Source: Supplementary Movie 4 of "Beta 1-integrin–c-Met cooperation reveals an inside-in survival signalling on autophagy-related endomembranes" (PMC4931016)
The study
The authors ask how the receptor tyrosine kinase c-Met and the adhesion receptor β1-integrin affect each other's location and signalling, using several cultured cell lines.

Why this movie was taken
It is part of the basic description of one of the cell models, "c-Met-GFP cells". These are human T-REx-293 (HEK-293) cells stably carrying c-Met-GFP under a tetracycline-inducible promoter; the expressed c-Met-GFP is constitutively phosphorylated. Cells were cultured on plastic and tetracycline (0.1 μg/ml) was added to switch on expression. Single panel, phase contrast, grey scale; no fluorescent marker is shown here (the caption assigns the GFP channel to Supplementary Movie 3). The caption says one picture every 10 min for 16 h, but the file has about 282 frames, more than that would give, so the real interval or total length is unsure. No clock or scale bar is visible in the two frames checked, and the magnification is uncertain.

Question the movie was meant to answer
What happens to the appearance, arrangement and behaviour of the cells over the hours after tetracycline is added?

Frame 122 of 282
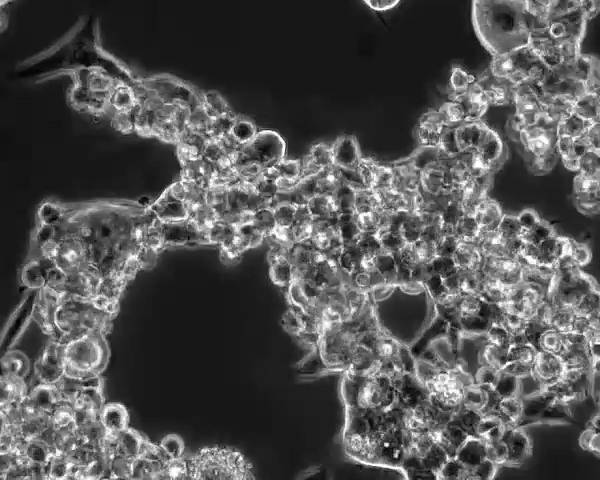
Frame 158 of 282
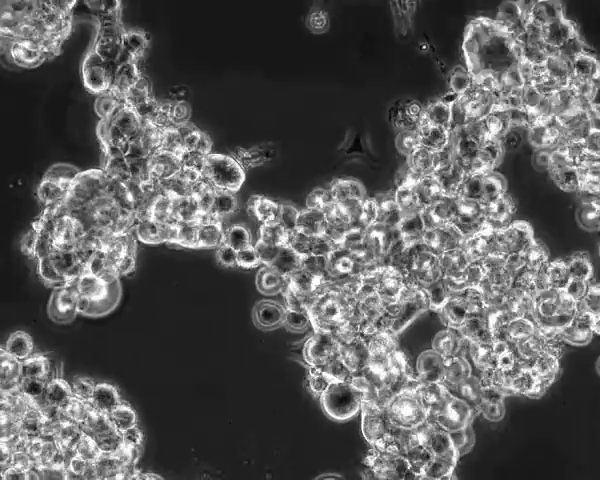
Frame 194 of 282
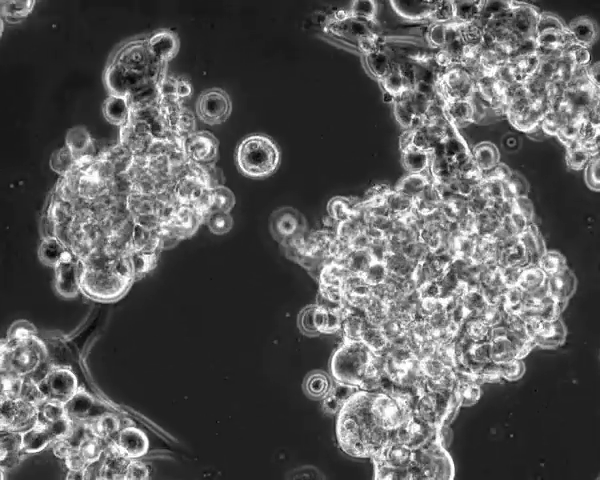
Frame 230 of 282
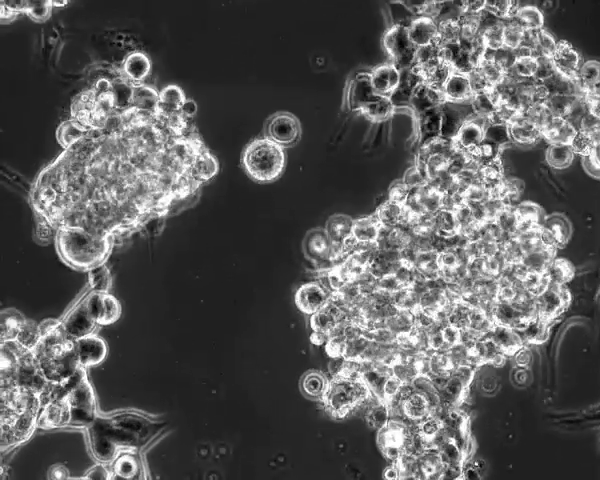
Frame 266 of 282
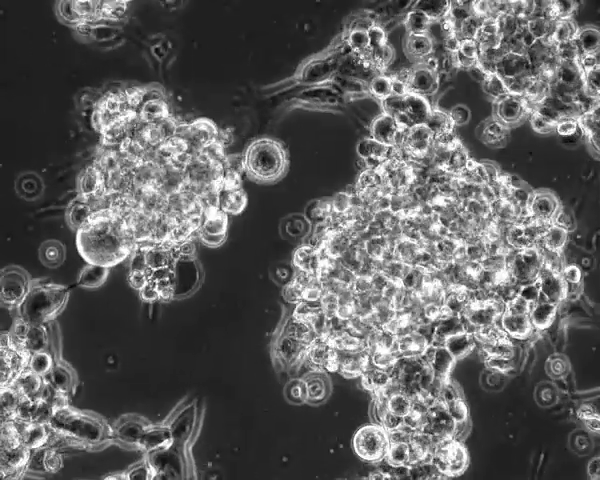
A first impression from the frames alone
Re-spreading begins near the c-Met-GFP peak, before the GFP signal falls. Seen: the lower-left mass is a compact heap of round cells at frame 161. By 169-177 it puts a thin process onto bare plastic, by 193-201 it has branching pointed arms with phase-dark spread cells, and by 209-217 part of it is a chain that touches the left clump. Earlier notes put the end of the receptor rise at about frame 175 and the dimming much later. Inference: recovered traction need not wait for receptor decline. It might be adaptation (integrin recycling, deposited matrix), a low-expressing subpopulation, or a second, slower response to active c-Met. This weakens the link to falling GFP that the summary raised for late outgrowth.

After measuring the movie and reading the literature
Cells gripping again are often low in c-Met
After the switched-on receptor c-Met makes a sheet of human cells ball up, a few cells crawl back onto the plastic before the overall receptor signal falls, and these cells tend to look dimmer for the receptor than round cells at the edges of the heaps, though the two groups overlap and thickness may explain part of the difference.

What could not be tested comes first: no spreading cell was followed back in time, no thickness measure exists, receptor activity was not imaged, and there is one field with no independent repeat.

Tetracycline switches on an active c-Met-GFP in these HEK-293 cells, and the sheet pulls up into heaps of round cells. The first reader saw one heap send arms over bare plastic before the receptor signal falls, and took this to weaken the link between re-spreading and receptor loss.

The arms are real. A process is visible by about frame 153-161, earlier than stated. Both lower-left arms advance, about 70 px in 40 frames and 98 px in 16, while specks on the plastic stay put. The timing also holds: whole-field GFP rises to about 174, is flat to about 222, then falls.

The matching GFP movie shows that the average hides local differences. The arms read about 0-4 where most nearby round cells read 10-14, and the other three outgrowth sites are dim beside bright heaps. Those round cells were hand-picked, so I made a wider count on phase pictures at frames 211, 229 and 268. Spread-cell medians were 4.6, 4.6 and 2.2, against 9.7, 7.2 and 6.8 for heap-edge round cells; 33 of 35 spread readings lay below the round median of their frame. Against this, only 21 of 35 were below half that median, 11 of 58 round readings were below the spread median, one spread cell read 11.7, and all 18 isolated round readings were 7.0 or less. Dimness therefore does not predict spreading by itself, and thickness, focus and stray light may explain part of a 1.6-3 fold gap. For one chain, total light per cell is about four times below hand-picked neighbours at similar projected area, and flat sheets at frame 104 were readable at 9.6-18.5, so optics are an incomplete account.

I favour the low-expressing option that the reader listed, at about 55%. Adaptation at high c-Met or a delayed response predicts bright spreading cells, and 2 of 35 readings reached the round median. Whether the dim cells were always low or lost c-Met is open; the lower-left region dims from about 164, but bright cells also leave it.

The source paper describes complete detachment. Its Supplementary Fig 1f shows c-Met inhibitor turning such clusters into spread cells and chains, Supplementary Fig 3e-f shows the loss of surface integrin, and Fig 3c shows elongated dim neighbours. The principle is known. What remains is a small one: spontaneous re-spreading in one field, associated with lower receptor signal, cause untested. Single-cell tracking with a volume dye would decide it.

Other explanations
(1) Thickness, focus and light from the heap account for most of the dimness, with c-Met per cell similar: about 20%. For: the usual gap per area is only 1.6-3 fold, and round cells are thicker. Against: flat sheets at 104 were readable, and one chain's total per cell is low; those sheets may also carry heap light. 
(2) Local loss of c-Met in once-bright cells: about 12%. For: lower-left mean falls from about 164 and the root patch from 141 to 165. Against: bright lobes roll away or leave the frame; fixed patches do not follow a cell. 
(3) Adaptation at high c-Met (integrin recycling, deposited matrix): about 8%. For: onset precedes the global fall; plastic was covered by cells before. Against: predicts bright spreading cells; only 2 of 35 spread readings reached the round median. Not excluded if rival 1 holds. 
(4) Slower motile response to active c-Met: about 4%. Same objection. 
(5) Stretched old attachments or stage drift: about 1%; tips advance, specks stay still.

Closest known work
Nearest, opened: PMC4931016 (source; passages and figures above). Same: these cells, and re-spreading into chains when c-Met is inhibited, with integrin return to the surface. Left as new: spontaneous re-spreading without a drug while field GFP is high, and its association with lower c-Met-GFP in one field. 
PMC9624249 (review by the same group; passages opened): cites Mai et al. 2014, constitutively active c-Met causing integrin-independent rounding; no low-expresser re-spreading in what I read. Mai 2014 was not found and not read. 
PMC10165398 (not opened): partial adhesion loss drives rounding; no c-Met. 
PMC10494183 (not opened): non-uniform Tet-On activation in hiPSCs; uneven induction is ordinary.

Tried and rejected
'Several times dimmer' as a general claim, made in my first version: the wider count gives 1.6-3 fold per area with overlap, so it was narrowed; a about 4-fold per-cell figure holds only for one chain against hand-picked round cells. Automatic tip threshold and footprint registration failed. Phase-dark v bright pixel split not used: the dark class includes halo and background. Lower-left mean after 193 partly reflects bright cells leaving the frame. GFP background drop near 252 handled by subtraction. Backward tracking of single arm cells was not done: cells pile up and cannot be told apart.

